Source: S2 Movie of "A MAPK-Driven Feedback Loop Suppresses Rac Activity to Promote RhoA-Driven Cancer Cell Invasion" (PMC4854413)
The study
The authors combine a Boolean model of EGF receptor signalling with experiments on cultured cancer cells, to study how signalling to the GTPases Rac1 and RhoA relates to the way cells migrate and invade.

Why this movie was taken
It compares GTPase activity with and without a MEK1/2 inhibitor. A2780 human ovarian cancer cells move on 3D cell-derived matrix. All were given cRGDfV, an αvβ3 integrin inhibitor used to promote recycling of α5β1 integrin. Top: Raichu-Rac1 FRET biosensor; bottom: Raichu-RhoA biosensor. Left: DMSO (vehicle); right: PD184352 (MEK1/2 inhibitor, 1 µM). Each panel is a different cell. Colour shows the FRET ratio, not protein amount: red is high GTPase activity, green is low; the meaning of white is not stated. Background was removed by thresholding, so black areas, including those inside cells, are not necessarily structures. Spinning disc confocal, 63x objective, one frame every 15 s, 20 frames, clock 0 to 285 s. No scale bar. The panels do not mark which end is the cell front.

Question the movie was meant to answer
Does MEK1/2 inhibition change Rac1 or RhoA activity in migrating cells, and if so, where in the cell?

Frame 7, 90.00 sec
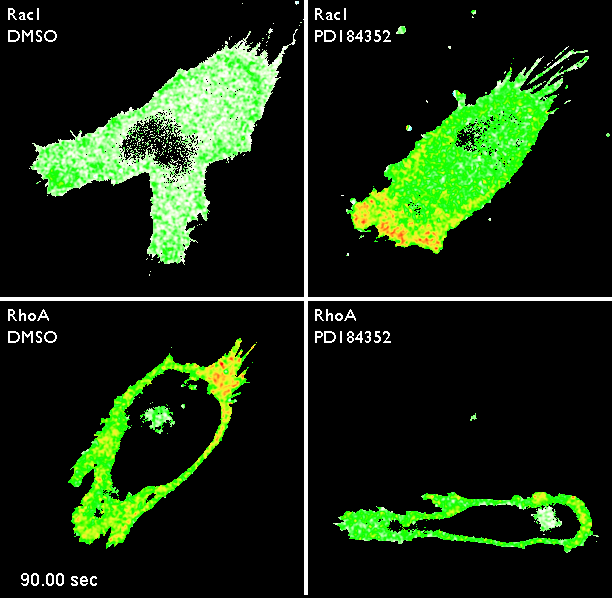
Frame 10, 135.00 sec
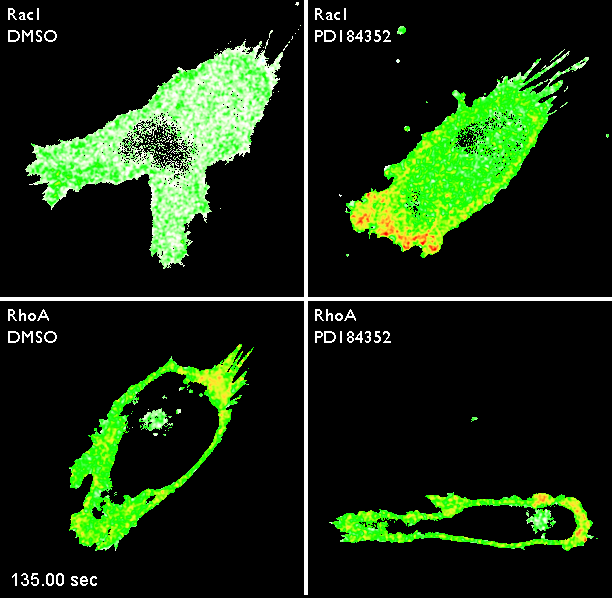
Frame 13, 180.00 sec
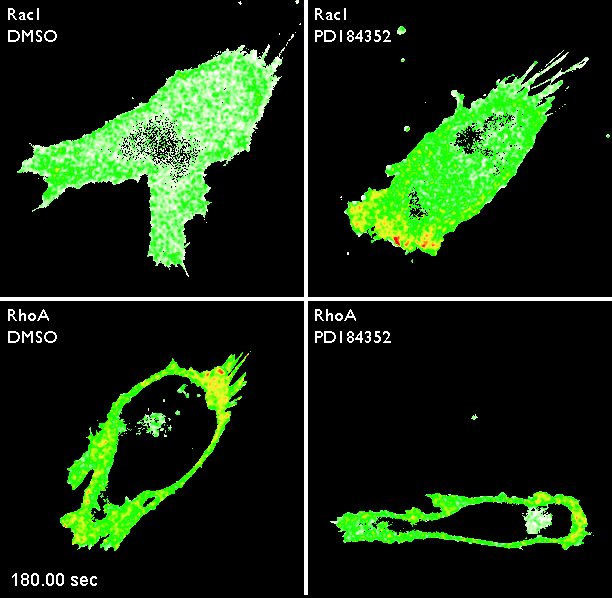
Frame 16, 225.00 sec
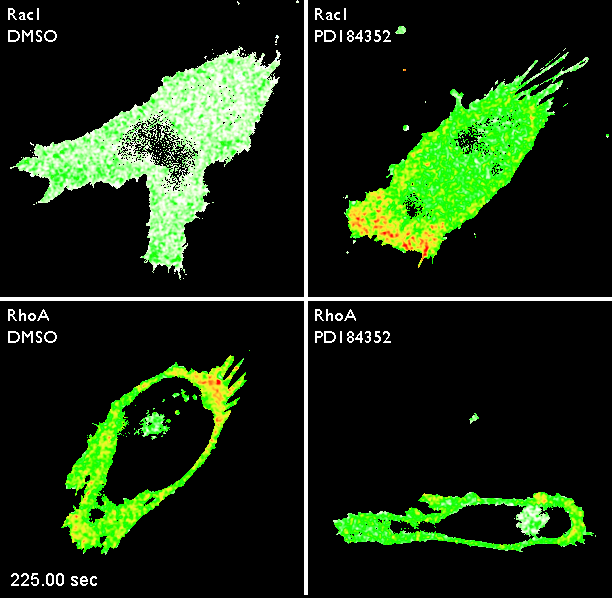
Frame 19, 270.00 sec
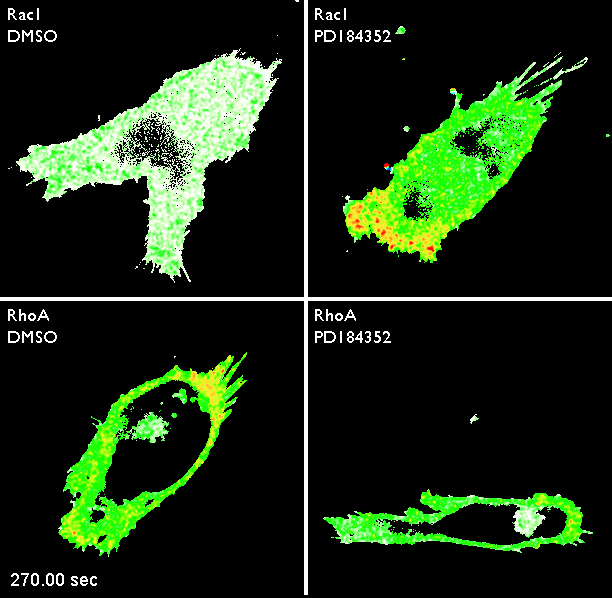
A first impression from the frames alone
Two unrelated cells develop a new signal-free pocket just behind the protruding front. Seen: the MEK-inhibited Rac1 cell has no pocket behind its front at first. Sparse missing pixels appear there around frames 5-7 and become a compact persistent patch by frames 14-20. The vehicle RhoA cell likewise goes from intact to pinholes (about frames 5-7) to a stable hole in its advancing lobe (frames 12-20). The site is shared although sensor, treatment and cell differ. Inference: the pocket could be a vacuole or macropinosome, a thin or lifted zone between protrusion and cell body, membrane closing around a matrix fibre, or local loss of sensor. A thresholding cause is quite possible: bleaching could drop dim pixels out, or thickening could push pixels out by saturation. The notes recorded only the Rac1 pocket and left it unexplained.

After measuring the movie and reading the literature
Black pockets behind cell fronts are mask holes
In 2 of 8 filmed cells a black pocket appears behind the front, but black here only marks sensor signal below a fixed brightness cut-off, and such holes open and close in many parts of these cells, so no new structure is shown.

First, what could not be tested: there are no raw intensities or z-stacks for these cells, so neither the local dimming nor its cause is measured. Using ratio noise as a stand-in was inconclusive.

Both pockets are real in the pixels, in 2 of the 8 filmed cells. In the MEK-inhibited Rac1 cell, black pixels behind the front rise from 4 to 506 over 20 frames. In the vehicle RhoA cell, a hole in the leading lobe grows from pinholes to 132-184 pixels by frames 12-20. The first reader's wording needs two corrections: the RhoA lobe already had pinholes there in frame 1, and the Rac1 patch is unsteady, dropping from 476 to 209 pixels between frames 14 and 15, together with the nuclear hole.

What does black mean? Each YFP image was band-pass filtered, and only pixels above a fixed value were kept. Black inside a cell is therefore filtered sensor brightness under a cut-off, not GTPase activity, and saturation would not produce it. The paper's S6 Fig shows such holes coming and going in another cell, with no matching structure visible in the raw image. Both pockets flicker with black area elsewhere in their own cell (rho 0.62; 0.56).

The shared position is weak evidence. With one rule applied to all 8 cells, new lasting black patches open in 5 and old ones fill in in 6, mostly around the body void rather than behind the front. None of 4 cells in S4 grows the same compact pocket, though two gain patches and one tears at a neck behind its front. The RhoA pocket adjoins and briefly merges with the body void.

Simple bleaching does not explain the growth: the nuclear hole has no trend, and total black area falls in the two vehicle cells, although it rises in the inhibited Rac1 cell. A filter side effect changes the simulated signal only 1-3%. I infer a local dimming, most simply from thickening or lifting out of a single confocal plane, at about even odds against all other causes together.

A vacuole, macropinosome or fibre indentation remains possible. The compact RhoA pocket, about 3 µm wide, is the better candidate. Its relative ratio falls as it forms, unlike the RhoA burst reported after macropinosome closure in fibroblasts (review), but few pixels remain to judge.

The paper does not discuss the pockets, though the RhoA hole is visible and unmarked in Fig 3G. Mask and low-signal artefacts are well known in ratio imaging. I rate this a masking artefact over an unexplained local dimming, of low interest.

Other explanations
1. Whole-cell bleaching under a fixed threshold, about 5% as main cause. For: it could act on near-threshold areas. Against: the nuclear hole has no trend; black area falls in the vehicle Rac1 cell (3211 to 2042 px) and in the vehicle RhoA cell (9244 to 8284 px). In the Rac1 PD cell total black area does rise, 873 to 1446 px, mostly from the pocket itself.
2. Saturation, about 1%. Against: the mask has only a lower limit; bright tips stay in the mask in S6.
3. Filter side effect of a spreading or brighter front, about 5% alone. Simulation with uniform cells: pocket signal falls 1-3%, minimum in the cell centre. Limits: my reading of the filter and an assumed pixel size; the brighter-front test was valid for the Rac1 cell only. It could tip a near-threshold zone.
4. Vacuole or macropinosome: about 15% in the RhoA cell, 7% in the Rac1 cell. For: the RhoA pocket is compact, about 3 µm, and lasts over 2 min. Against: the Rac1 pocket is diffuse and half refills between frames 14 and 15. No fluid or membrane marker, so untested.
5. Membrane indented by or closing round a matrix fibre, about 10%. For: the Rac1 pocket is stationary while the front advances. Against: the body there hardly moves either; no matrix channel. Untested.
6. Local sensor loss, about 10%. Untested.
7. In the RhoA cell, extension of the body void: the neighbouring gap and merging in frames 12-14 support it; compatible with the best explanation.

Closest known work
PMC4854413 (source; opened): same mask method and transient mask holes in S6; growing pockets behind the front are not described. What is left as new is only this description in 2 cells.
PMC8418531 (opened, passages): noise, masking and background subtraction create false features in ratiometric biosensor images; same class of problem, but ratio gradients at cell edges, not mask holes.
PMC4179697 (opened, passages): review; Rac1 drives ruffles and macropinosomes, and it cites a burst of RhoA activity after macropinosome closure in fibroblasts. The RhoA pocket here shows a falling, not rising, relative ratio, which does not favour that reading.
PMC10959525 and PMC5490010 (not opened, search listing): tunnels through endothelial cells; different cells and trigger.

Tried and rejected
Global bleaching; saturation; repeated frames; broad-filter side effect as sole cause; the site behind the front as special (new or filled-in patches occur in most cells and sites); the same event in S4; ratio noise as a stand-in for raw intensity (inconclusive, weak positive control); a mention in text or S1 Table; a matching report in 6 searches (none among the listed hits). My earlier statement that S4 grows no comparable black patch is narrowed: 2 of 4 S4 cells gain patches, but not this compact pocket.

